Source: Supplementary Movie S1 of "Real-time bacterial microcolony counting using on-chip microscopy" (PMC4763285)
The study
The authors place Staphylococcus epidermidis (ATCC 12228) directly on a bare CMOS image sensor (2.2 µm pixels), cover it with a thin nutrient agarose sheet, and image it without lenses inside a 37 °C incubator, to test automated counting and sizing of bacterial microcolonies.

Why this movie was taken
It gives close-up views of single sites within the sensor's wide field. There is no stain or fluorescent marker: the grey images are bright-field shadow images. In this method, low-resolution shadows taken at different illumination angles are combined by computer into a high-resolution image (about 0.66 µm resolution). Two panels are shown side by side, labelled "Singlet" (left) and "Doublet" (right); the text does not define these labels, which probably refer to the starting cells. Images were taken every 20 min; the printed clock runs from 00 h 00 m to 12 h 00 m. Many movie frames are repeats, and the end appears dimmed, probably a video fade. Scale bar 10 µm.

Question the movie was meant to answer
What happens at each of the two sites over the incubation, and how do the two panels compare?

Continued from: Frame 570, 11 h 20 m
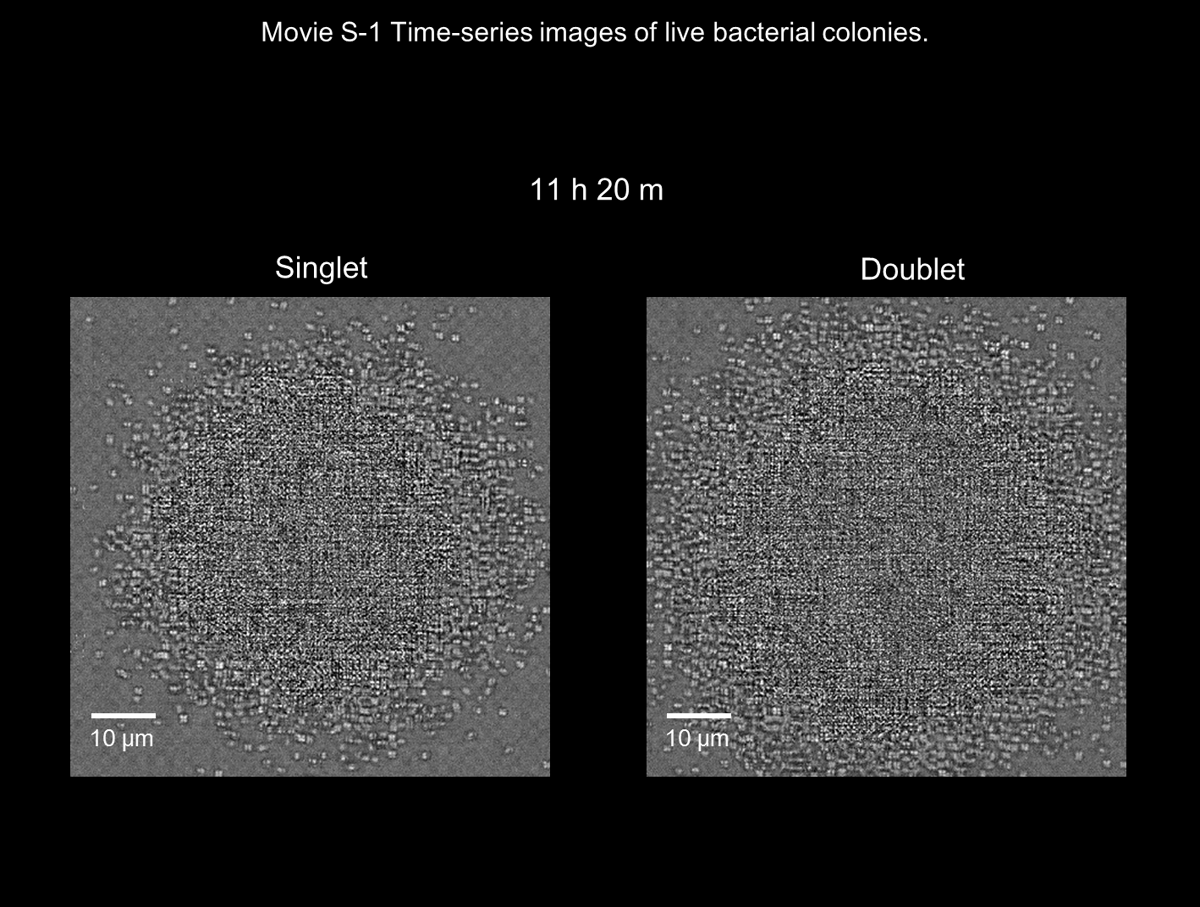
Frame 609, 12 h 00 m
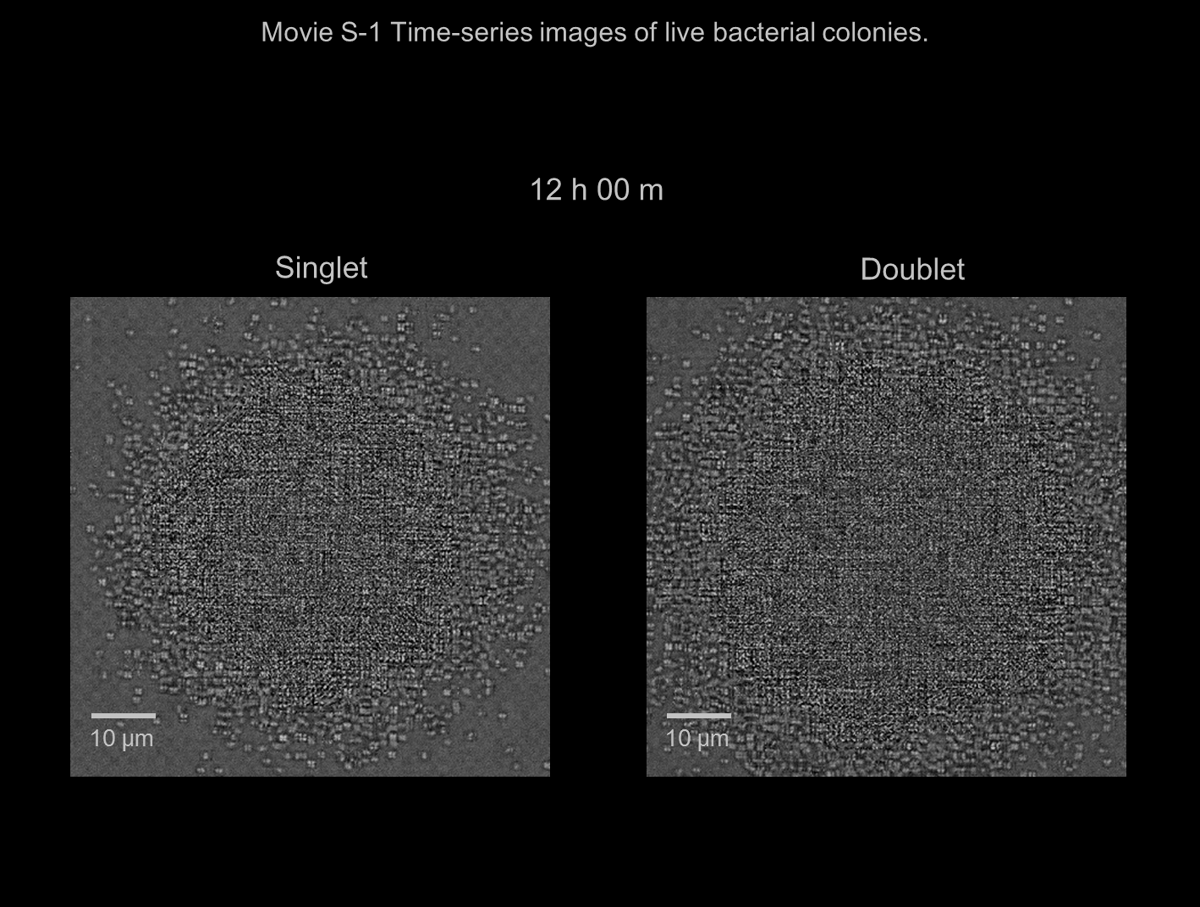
Both colonies keep feeding their fringes while their dense cores widen little. Over these 40 minutes each core edge moves by only about 1–2 µm, which is hard to separate from its fuzzy boundary. The fringes still fill in: around the doublet, loose cells crowd together and occupy ground that was bare at 11 h 20 m, and the singlet's fringe thickens slightly and crowds further against the edge of view on one side. Division within the fringe and cells released from the core probably both contribute. Forty minutes is about one early doubling time, yet neither visible footprint comes close to doubling. Slower growth, unseen thickening or spread out of view could each explain this. The final dimming also affects the lettering, so it is a video fade, not cell death.

Overall, both sites follow the same course. The doublet stays larger, probably because of its second founder, but its core is only about 1.5 times the singlet's in area. One site of each kind cannot establish a general difference.

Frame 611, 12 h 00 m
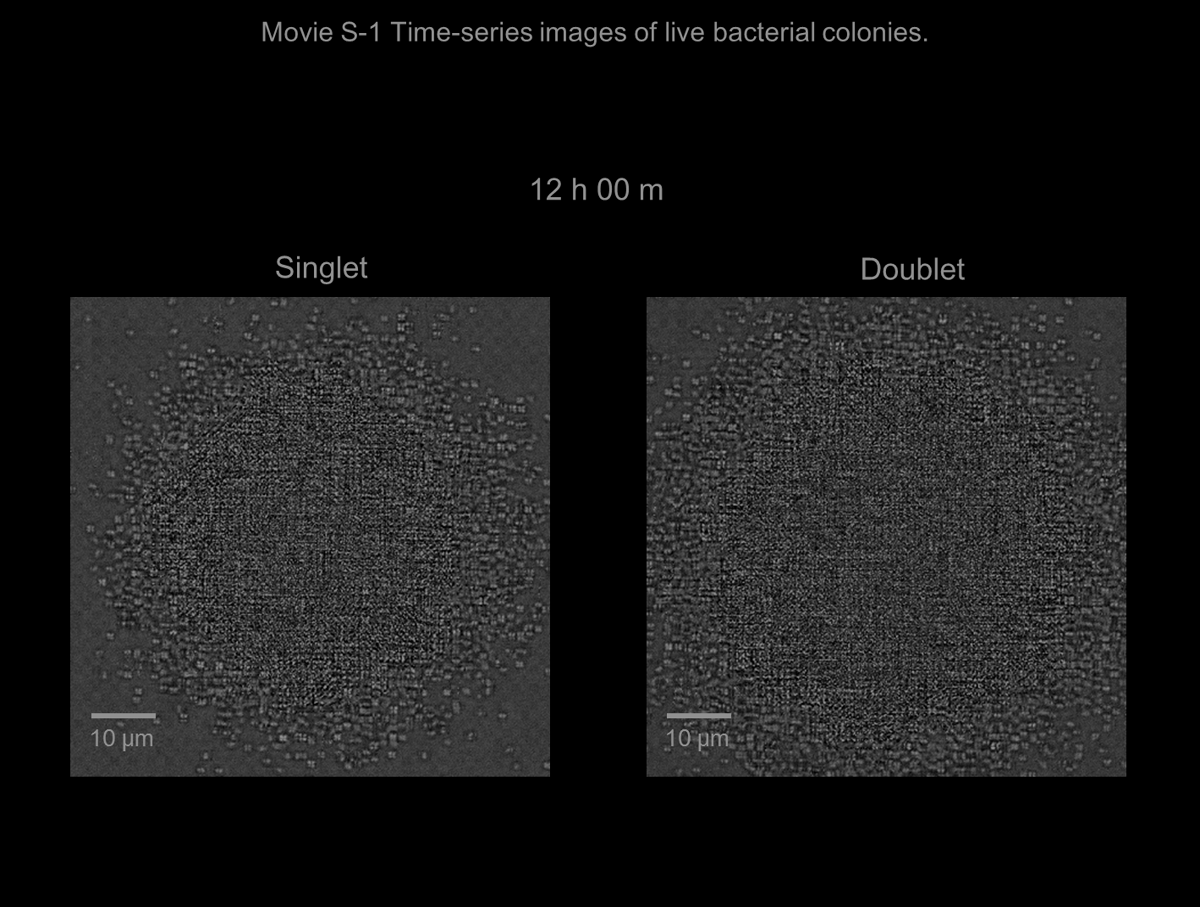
Neither colony changes here: the clock stays at 12 h 00 m, and every fringe cell and core edge keeps its place while the picture and lettering dim together. This is the same time point shown again during the fade, so it adds no growth time and cannot tell us whether the cocci have stopped dividing, thickened their cores or lost viability.

The last biological state therefore stands: at each site a dense core, probably of stacked cells, is surrounded by loosely held daughters, with the doublet still larger and partly out of view. Whether the slow widening of the cores reflects nutrient or oxygen limitation, or growth hidden in depth, would need later time points, a measure of colony thickness, or a viability or growth reporter.

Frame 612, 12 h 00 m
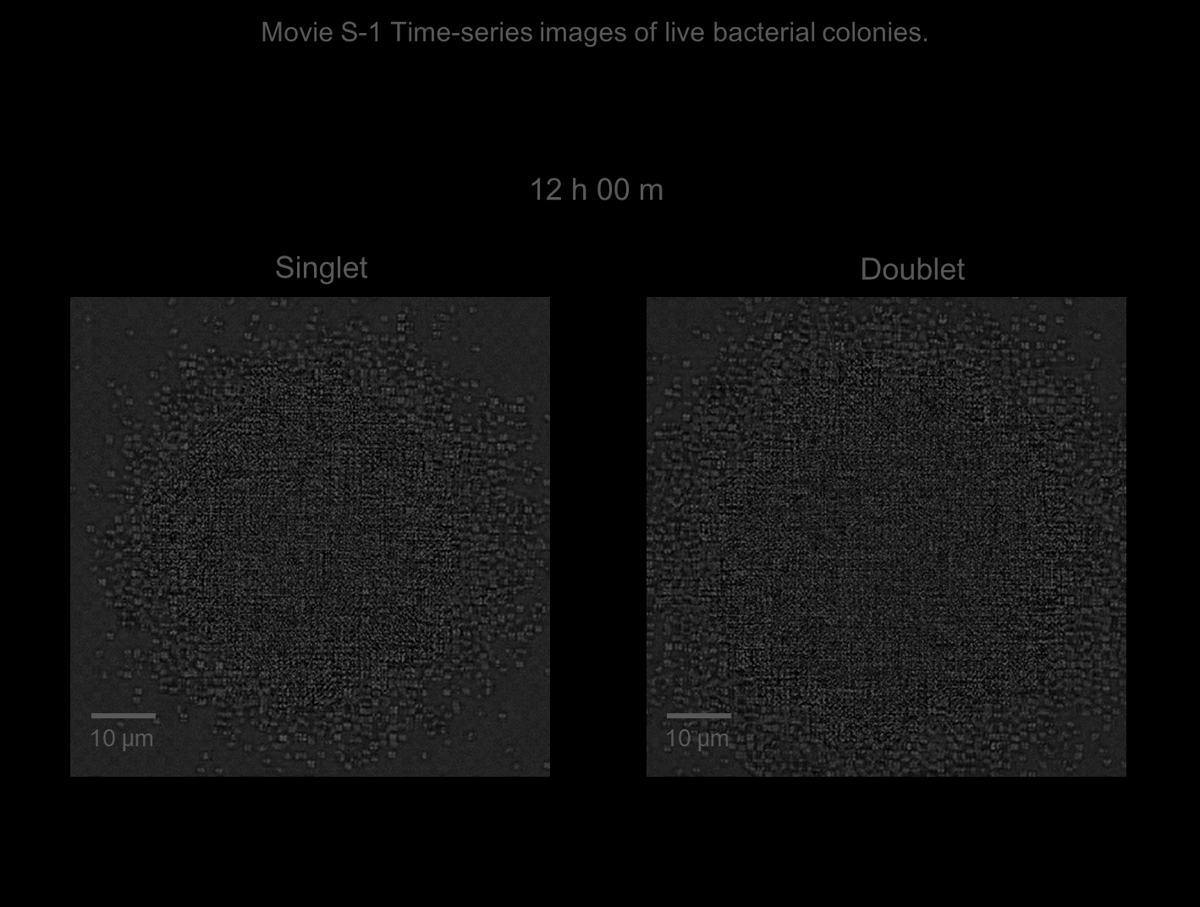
The colonies show no further biology here: the clock still reads 12 h 00 m, and the singlet's loose daughters and core edge keep the same arrangement while cells, background and lettering all dim together. This is the same moment repeated during the video fade, so it says nothing new about division, shedding or viability in either colony.

The movie's answer therefore rests on the preceding 12 hours. At both sites, non-motile cocci grew from one or two founders into a dense core surrounded by loosely held daughters, and the doublet's two microcolonies merged early and stayed larger. Whether the cores finally slowed because nutrients or oxygen ran short, or kept growing in thickness where this view cannot see, remains open.

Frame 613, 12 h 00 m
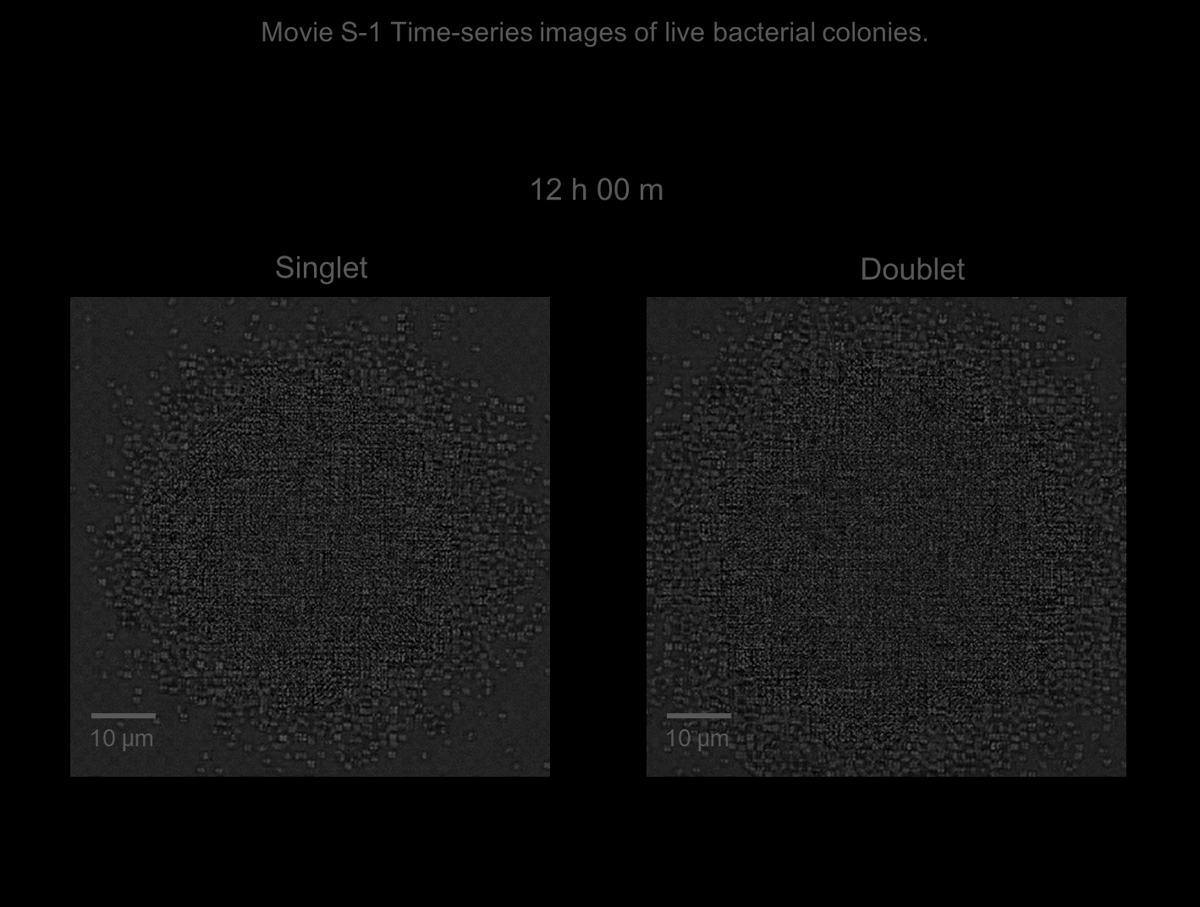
Neither colony changes: the clock stays at 12 h 00 m, and the singlet's outlying cells, its core edge and the doublet's crowded fringe all keep exactly the same arrangement. This is the same time point held during the fade, so no growth time has passed, and the stillness cannot be read as cocci that have stopped dividing, stopped shedding or died.

The final state therefore stands as described: at each site, a dense core, probably of stacked cells, surrounded by loosely held daughters, with the doublet still larger and partly out of view. The cause of the late slowing in core widening remains unresolved.

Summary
Staphylococcus epidermidis* grows by building peptidoglycan and splitting across septa. Held under agarose that supplies nutrients at 37 °C, these non-motile cocci turned local division into spreading colonies. Founders became detectable at 00 h 20 m (doublet) and 00 h 40 m (singlet), and were probably dividing by 01 h 40 m to 02 h 20 m. The doublet's two microcolonies met by 04 h 00 m. Area doubling took about 40–50 min until 04 h 40 m, then about an hour until 08 h 40 m. Daughters began to appear beyond the edges around 05 h 00 m–05 h 20 m, and detached cells roughly tripled between 08 h 00 m and 08 h 20 m at both sites. Loose fringes then thickened around dense, probably stacked cores. Both colonies spread fastest between about 07 h 40 m and 09 h 20 m, probably because interior cells pushed their neighbours outward while loose daughters spread ahead. From about 09 h 40 m the cores widened only slowly while the fringes still filled in, up to 12 h 00 m. The final dimming is a video fade, not a change in the cells.

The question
The movie answers this partly. It clearly shows what happens: at both sites, barely detectable founders become a compact microcolony, then a dense core with loose daughters (04 h 40 m, 09 h 40 m, 12 h 00 m). The comparison is less certain. The doublet begins as two separate bodies about 6 µm apart, merges into an elongated mass, rounds up and stays larger, with similar relative growth. Its second founder probably explains its size, but colonies in the study's wide-field movie differ about 2.5-fold in area at 12 h 00 m, so ordinary variation could too. 00 h 00 m shows no identifiable founders, individual divisions and thickness are unresolved, and the doublet's fringe leaves the view from about 10 h 00 m. One site of each kind cannot establish a general difference.

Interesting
First, non-motile daughters appear several micrometres beyond the colonies, and at 08 h 20 m up to 16–18 µm out. The jump occurs at both sites, and across the wide-field movie, at the same clock time, which suggests a shared trigger. Weak cohesion (this strain lacks *ica*, PMC12364849) and fluid under the agarose could release and carry them. Their separation is clear; the mechanism is a guess. Compare this strain with an *ica*-positive one under different agarose stiffness, imaging every minute with tracer beads.

Second, core edges advance about 2.5–3 µm per hour until 06 h 40 m, then 4–6, then only about 1.5–2.5 after 09 h 40 m. The late slowing is well supported, but its cause is not: cells may stack, leave for the fringe, or lack nutrients or oxygen. Wide-field colonies of different sizes slow over the same hours, which fits a shared shortage better than a limit set by each colony's size. Confocal thickness measurements with a growth reporter, under varied oxygen and nutrient supply, would separate these.

Third, the doublet's footprint is about 1.6–2 times the singlet's around 03 h 00 m–04 h 40 m, but its core is only about 1.4–1.5 times larger from 06 h 40 m onward. Extra thickness, competition between neighbours or unequal early growth could explain this; I am moderately sure of the ratio. Differently labelled founders, tracked at many sites with biomass measured in three dimensions, would test it.

